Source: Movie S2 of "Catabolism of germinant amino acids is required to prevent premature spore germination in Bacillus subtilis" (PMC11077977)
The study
The authors work on spore formation in Bacillus subtilis (PY79). They compare wild type with mutants unable to break down particular amino acids, counting heat-resistant spores over days and imaging spores by microscopy.

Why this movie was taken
It shows a sporulating mutant lacking alanine dehydrogenase (Ald–), the first enzyme of alanine catabolism; Movie S1 is the matching wild type. Cells grown 24 h in S7 50 minimal medium (glucose, glutamate, ammonium; no alanine added) were loaded into a CellASIC ONIX B04A microfluidic plate with their own spent medium, which flowed for 8 h and was then stopped. Single panel, phase contrast, no fluorescent marker. Spores form inside a larger mother cell that later lyses; mature spores with low water content look bright, while spores with higher water content look dark. Images were taken every 5 min for 56 h; about half the file's frames are distinct, so the interval between distinct frames may be 10 min (unsure). No clock or scale bar is visible in the frames supplied.

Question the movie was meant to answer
How do the appearance and brightness of spores, inside mother cells or free, behave over time in this mutant's own spent medium?

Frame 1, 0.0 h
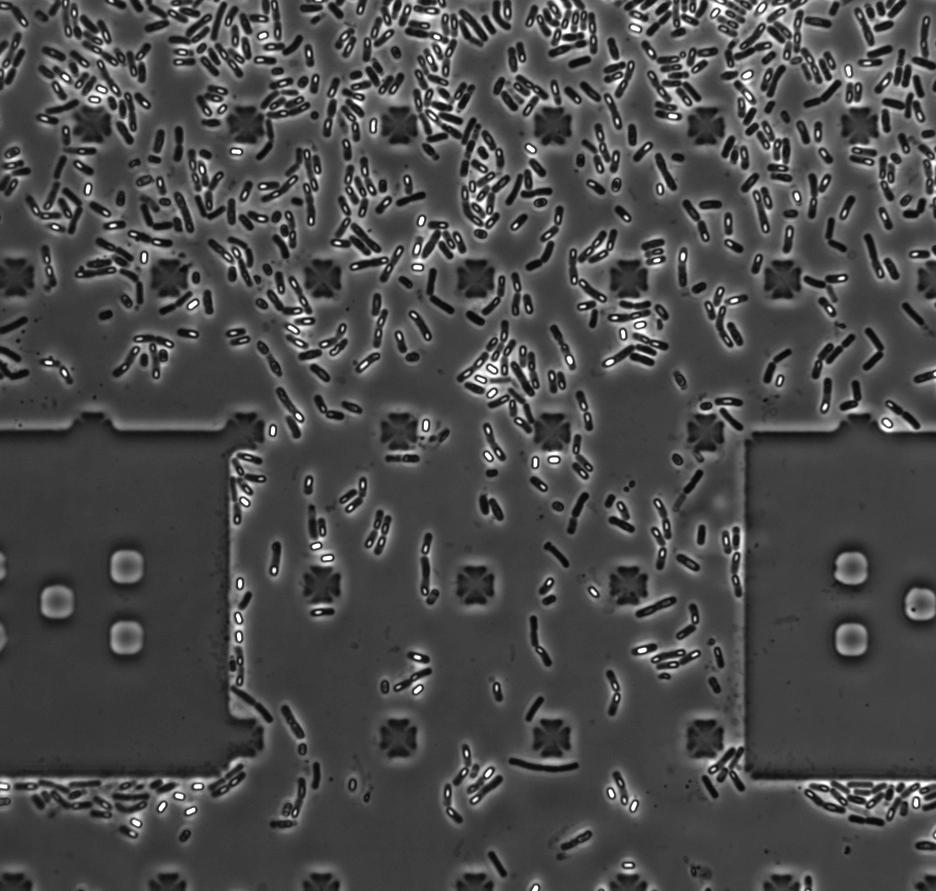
Starved *B. subtilis* cells are here at mixed stages of building spores. In known sporulation, a cell divides asymmetrically and the mother cell engulfs the smaller forespore. It then builds cortex and coat around it while the spore core takes up calcium-dipicolinic acid and loses water, which makes it refractile. Finally the mother cell lyses and releases a dormant spore.

This mutant lacks Ald, which converts L-alanine to pyruvate and ammonium, so alanine may build up in cells or spent medium. L-alanine is also a classic germinant, sensed in the spore's inner membrane by the GerA receptor. The movie can therefore test whether finished spores stay dehydrated or rehydrate and darken, as germinating spores do. Phase contrast reports that water content but not alanine itself.

After 24 h of growth, many rods already carry a bright oval forespore, usually toward one end, ranging from dim to strongly refractile, so maturation is unsynchronised. Scattered bright ovals without a surrounding cell show that some mother cells have already lysed. Other rods are uniformly dark and have either not sporulated or not yet reached the bright stage. A few short, dark ovals could be germinated spores, immature spores or small cells; one frame cannot distinguish these.

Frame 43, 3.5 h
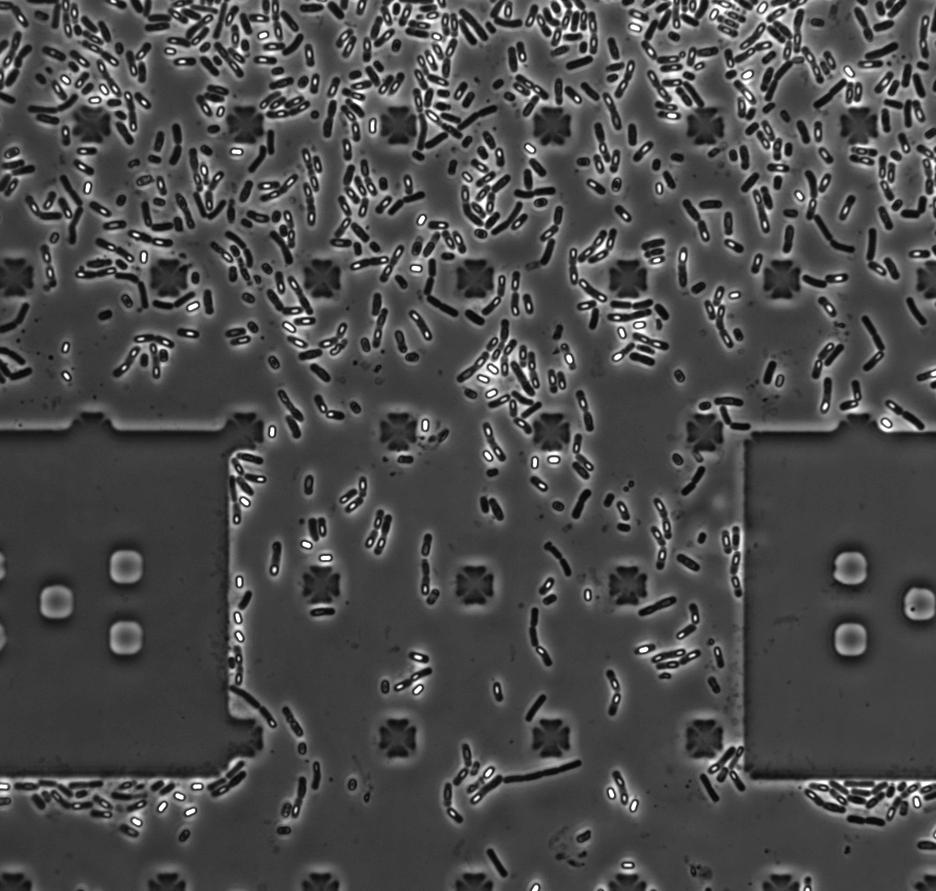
Forespores are already losing refractility inside mother cells that stay intact, while other mother cells lyse. Next to the left chamber's upper corner, two neighbouring mother cells each lose a bright forespore with their outlines unbroken, and a rod below the nearest pillar in the sparse zone does the same. Their cores have taken up water before release, by early germination or because they failed to hold a dehydrated state. At the same time some dimmer forespores brighten, so maturation and loss run side by side.

Late in sporulation, mother-cell autolysins normally digest the wall to release the spore. That fits a rod pair above the left chamber's roof, which breaks down to leave two free bright spores. Other lyses are less productive: near a group of sporulating cells in the dense zone, a rod with a bright forespore ends as fragments with no bright spore there, and nearby rods shrink to short dark ovals, probably hydrated spores.

Most free spores stay bright, so the spent medium is not triggering them in bulk. Some dark rods lengthen slightly, so a little vegetative growth continues, but no darkened spore grows out.

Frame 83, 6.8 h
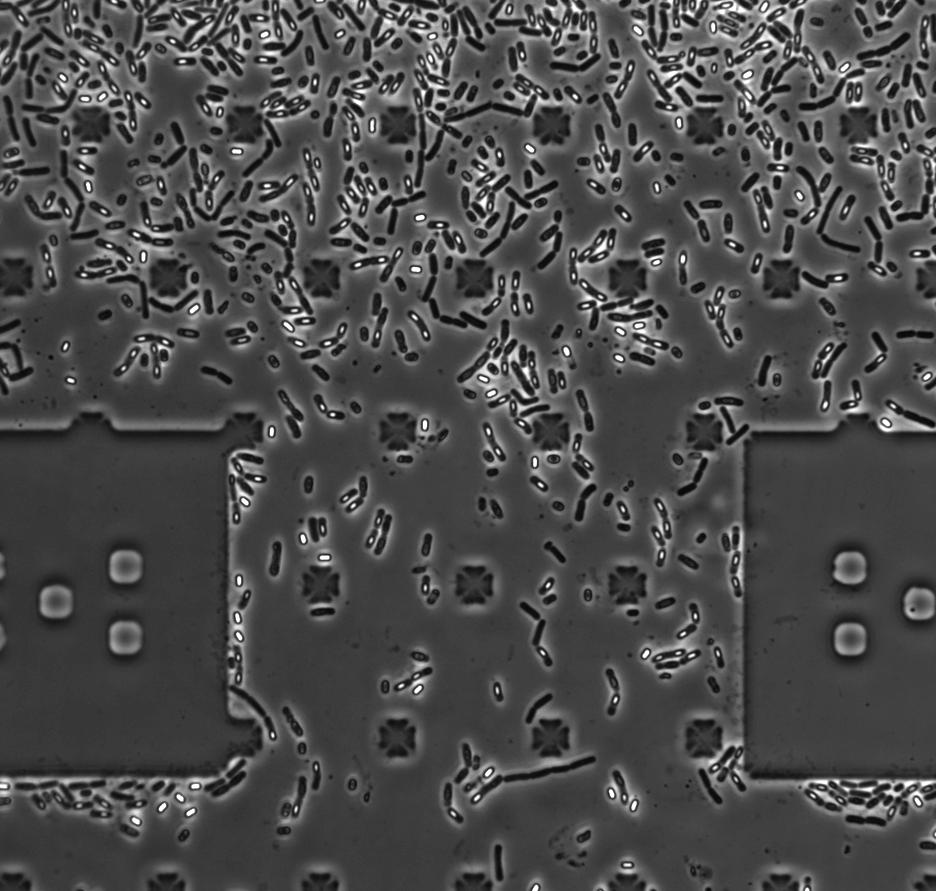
Rehydration is now under way mainly in spores that have not been released. In the sparse zone, several intact mother cells beside the left chamber's side wall lose their bright forespores, and across the field roughly ten forespores an hour go dark this way. Each change takes about 10–20 min and is not reversed, which fits germination: Ca-dipicolinate release followed by cortex hydrolysis. Alanine left unconsumed without Ald could reach a forespore's GerA from the mother cell, but the movie does not measure it. A few other forespores still brighten, so new spores are maturing into the same conditions.

A few released spores darken too. Beside a free spore that stays bright, its neighbour below the central cluster of sporulating cells turns dark between 3.5 and 4.1 h. Another close to that cluster and one farther down the sparse zone are also dark by about 4.2 h. Each keeps an oval outline, so its core has rehydrated without the spore disintegrating. Most free spores stay bright, perhaps because receptor levels differ.

None has clearly elongated, so outgrowth is not seen. Some dark non-sporulating rods still grow slowly: a chain in the sparse zone lengthens by about a fifth, so the medium still supports limited growth.

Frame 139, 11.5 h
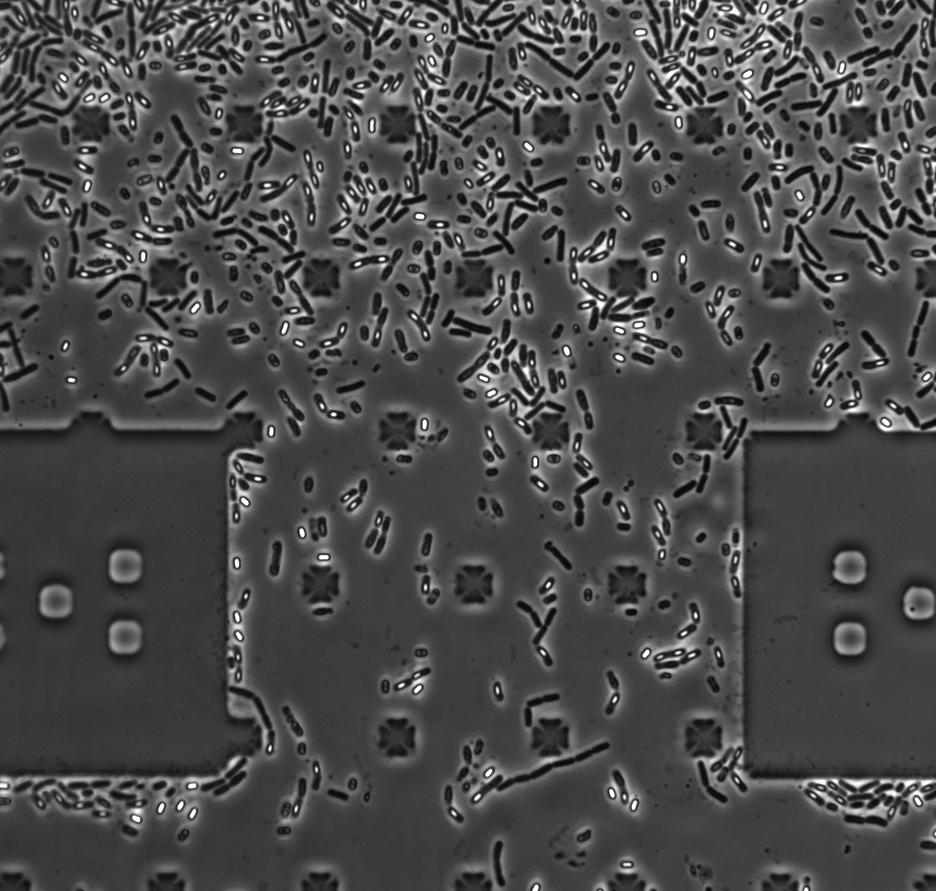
A vegetative subpopulation is now expanding while sporulating cells around it lose their refractile forespores. Dark rods without forespores keep elongating and dividing: in the dense zone, a single-file chain becomes a bundle of parallel rods, and in the sparse zone, short chains gain cells and buckle at their division sites. These grow from rods that were already there; I cannot trace any back to a darkened spore. Short rods near the left chamber's corner change position between frames, so they have drifted or swum in and are not evidence of local growth.

Lysed mother cells probably supply nutrients, alongside residual medium. Flow was due to stop near 8 h, which would let such products, and any alanine, accumulate locally, though both growth and forespore darkening had begun earlier.

Forespores keep darkening inside intact mother cells at roughly the same pace as before, and short dark ovals become common in the dense zone as mother cells break down around them. Many forespores there are still bright, and most free spores stay bright. One free spore beside the left-centre pillar goes dark in place between 9.9 and 10.7 h while its neighbour does not, which fits sporadic germination.

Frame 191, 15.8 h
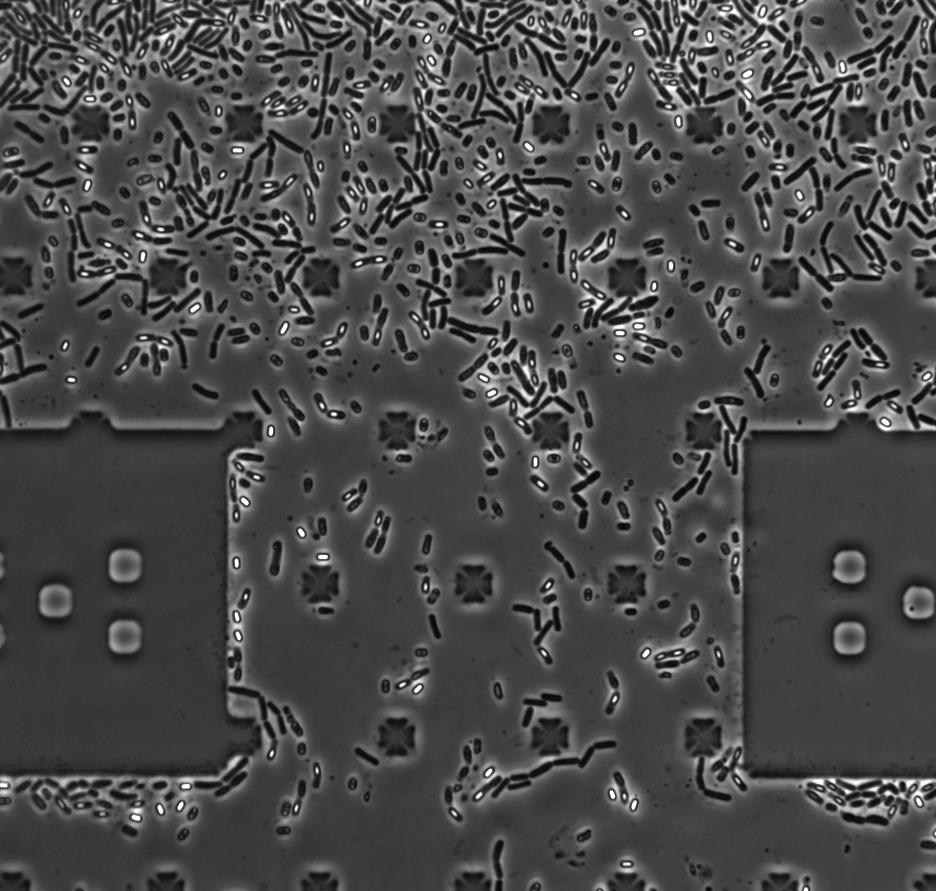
Rehydration continues at a high rate, still mostly in forespores inside intact mother cells, while a few mother cells deliver bright spores. In the sparse zone and through the dense zone, forespores that were bright at 11.5 h go dark with the mother cell's outline unbroken. That suggests a trigger, perhaps unconsumed alanine, that can act from the mother-cell side before lysis; forespores failing to hold their dehydrated state would look similar.

One small area of the dense zone shows how differently neighbours behave. Beside the pillar right of centre, a mother cell lyses near 13 h and leaves a free spore that stays bright, and a free spore next to it stays bright too. Not far away, beside the central sporulating cluster, another spore goes dark in place between about 15.0 and 15.8 h. A free spore above that cluster darkens between 13.0 and 13.7 h, and one beside a pillar at the mouth of the sparse zone between 12.8 and 14.4 h. All keep their outlines, which fits germination without visible outgrowth. Neighbours sharing the same medium still differ, so spore-to-spore sensitivity probably matters.

Vegetative chains keep dividing and buckling, but the lone rods newly present in the sparse zone are probably swimmers, not outgrown spores.

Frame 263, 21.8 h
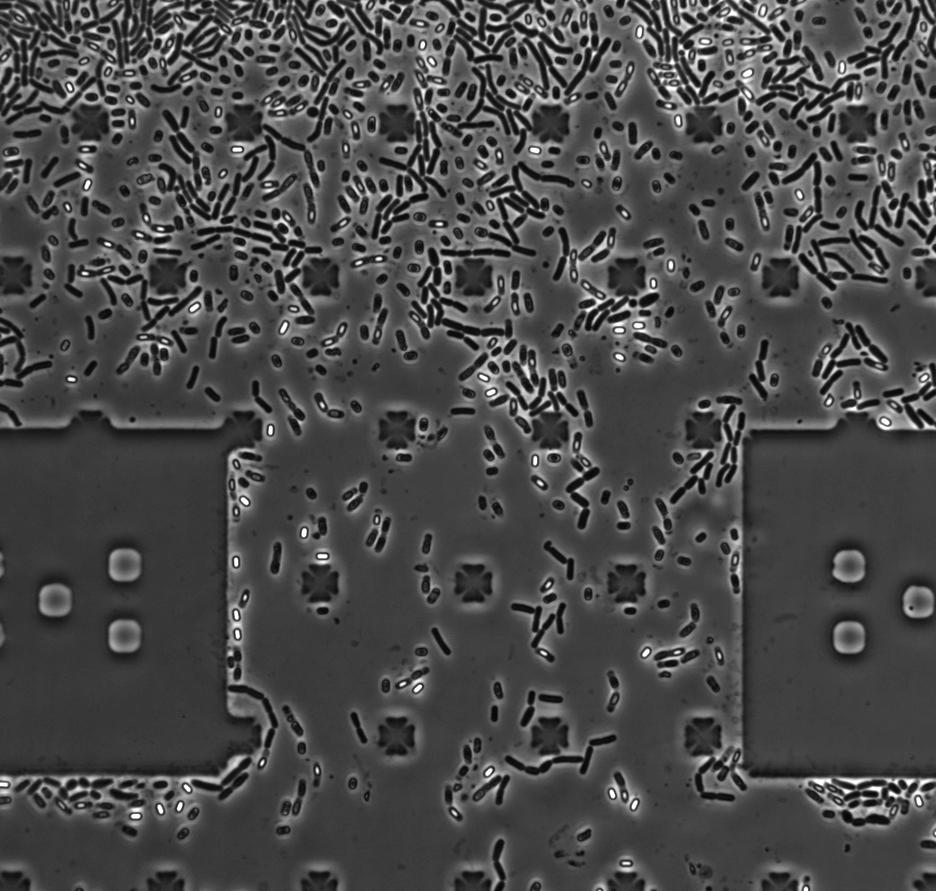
Most forespores that were bright at the start have now gone dark without being released, though the pace of darkening has roughly halved. Beside the left chamber's side wall in the sparse zone, of about fifteen mother cells with bright forespores at 0 h only about two still hold one that is clearly bright, whereas the seven bright free spores among them are all still bright. Finished, released spores therefore seem better able to hold dormancy than forespores still enclosed. Germination before release would explain this, although incomplete maturation could look similar.

Free spores do leave dormancy now and then, and neighbours in the same medium diverge. Just above the left chamber's roof, a free spore turns dark in place between about 18.3 and 18.8 h, while the one beside it stays bright. Another, next to a pillar at the left of the dense zone, loses its brightness between about 18.8 and 19.8 h. Darkening within minutes after many hours of stability suggests germination rather than slow leakage. The uneven timing may reflect differences in GerA level or local alanine.

Vegetative rods still grow slowly: bundles thicken in the dense zone, and chains beside the right chamber's upper corner add cells. A long sparse-zone chain bends and separates into shorter pieces. I still see no outgrowth from a darkened spore.

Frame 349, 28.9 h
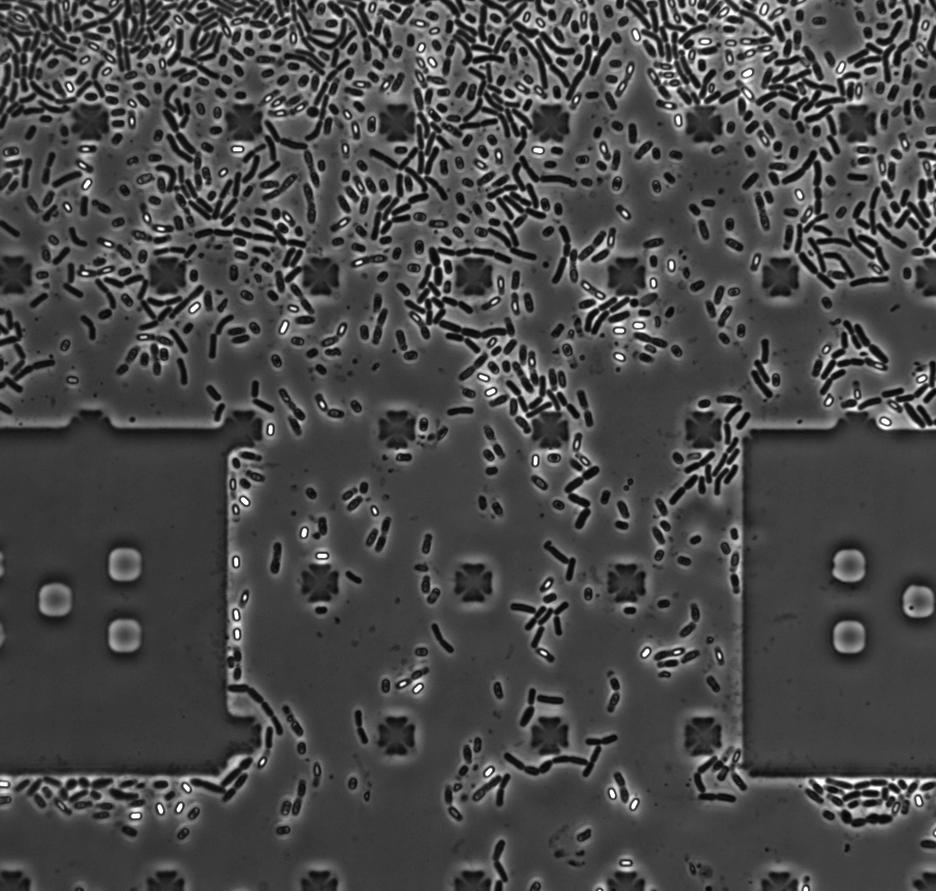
Rehydration has slowed to two or three spores an hour across the field, probably because most of the forespores able to respond have already done so, and the spores that have darkened are stalled before outgrowth. Above the left chamber's roof, the free spore that stayed bright when its neighbour darkened near 18 h now darkens too, between about 21.8 and 22.3 h. This supports the view that neighbours differ in timing, probably through receptor level or readiness, rather than in whether they can respond at all.

Both spores are still short ovals at 28.9 h, the first after about ten hours. In earlier work, Ald in the spore supported outgrowth after alanine-induced germination without changing how many spores germinated [PMC5754360]. So alanine may trigger germination here yet be useless as fuel without Ald; damage or general starvation would also fit.

Mother cells can still deliver a dormant spore: in the sparse zone below the left chamber's corner, one of a group of four breaks down and frees a bright spore, while the forespores beside it are dark. Most other free spores stay bright. Vegetative rods there elongate only slightly and bend at mid-cell, consistent with growth that is running out.

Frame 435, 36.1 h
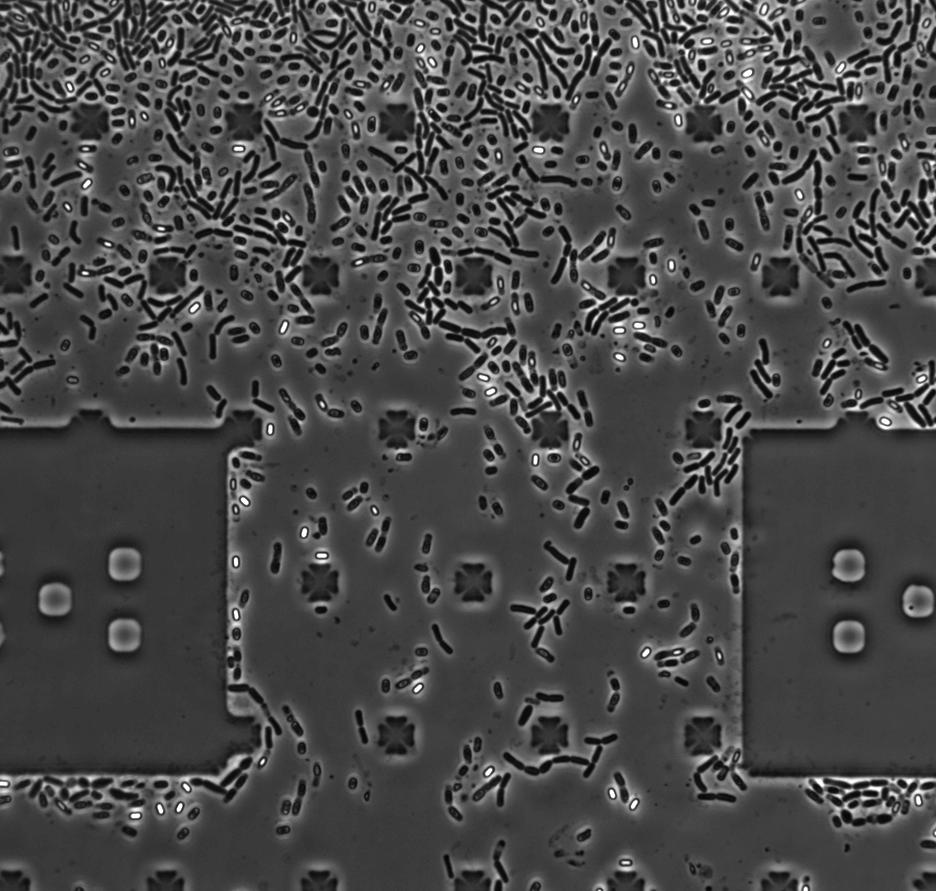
Vegetative growth has nearly stalled while spores and forespores keep rehydrating at two or three an hour, so darkening does not depend on visible population growth. Most anchored chains keep the same cell number and bends, suggesting that the medium and lysis products are largely spent. Rods newly seen in open areas have probably moved there.

In the dense zone above the left chamber's upper corner, a still-bright oval darkens between 30.5 and 31.0 h, and a forespore still within its mother cell dims between about 33.0 and 33.5 h. Close by, a larger free spore stays bright throughout. One spore in the row along the left chamber's side wall, bright for a day and a half, is also dark by about 36 h, while others there remain bright. This continues to fit individual germination thresholds, with alanine a plausible but unmeasured trigger; defective maturation could explain some forespores, but hardly a spore that stayed bright so long.

The two darkened spores above the left chamber's roof are still ovals, about 17 and 14 h after darkening, so the block before outgrowth persists.

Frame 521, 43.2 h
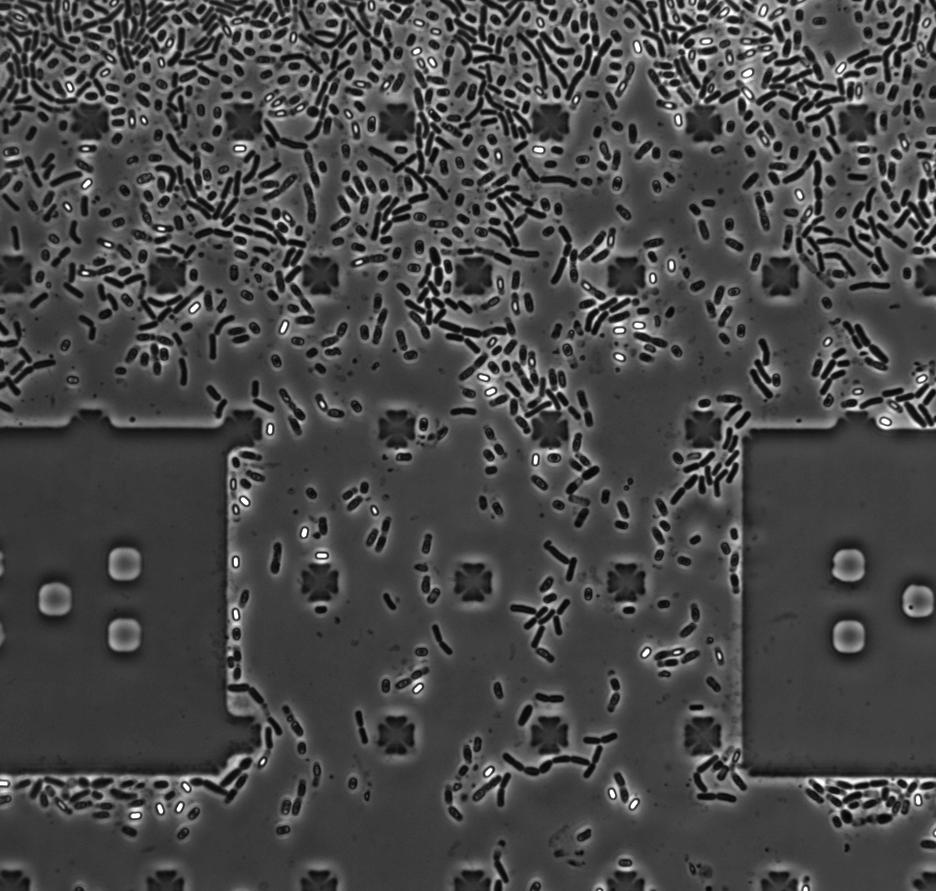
The population is now nearly static: spores still leave dormancy occasionally, about one or two an hour, and starvation is beginning to cost the vegetative cells. By a pillar in the middle of the dense zone, a forespore inside an intact mother cell darkens between about 37 and 38 h, and a free spore by a pillar at the bottom of the sparse zone, bright since the start, goes dark between about 39 and 40 h. Both keep their shape. The two free spores beside the pillar right of centre and many other brighter spores in the same medium do not change, so the trigger, possibly alanine, still acts spore by spore.

Anchored vegetative chains add no clear cells. In the zigzag chain below the central cluster, one rod turns pale within its outline from about 38 h, so it has probably lost cytoplasm. In starved *B. subtilis*, falling membrane energy can unleash autolysins, which would explain this. Such lysis could release a little more nutrient or germinant, but I see no wave of germination around it and no outgrowth.

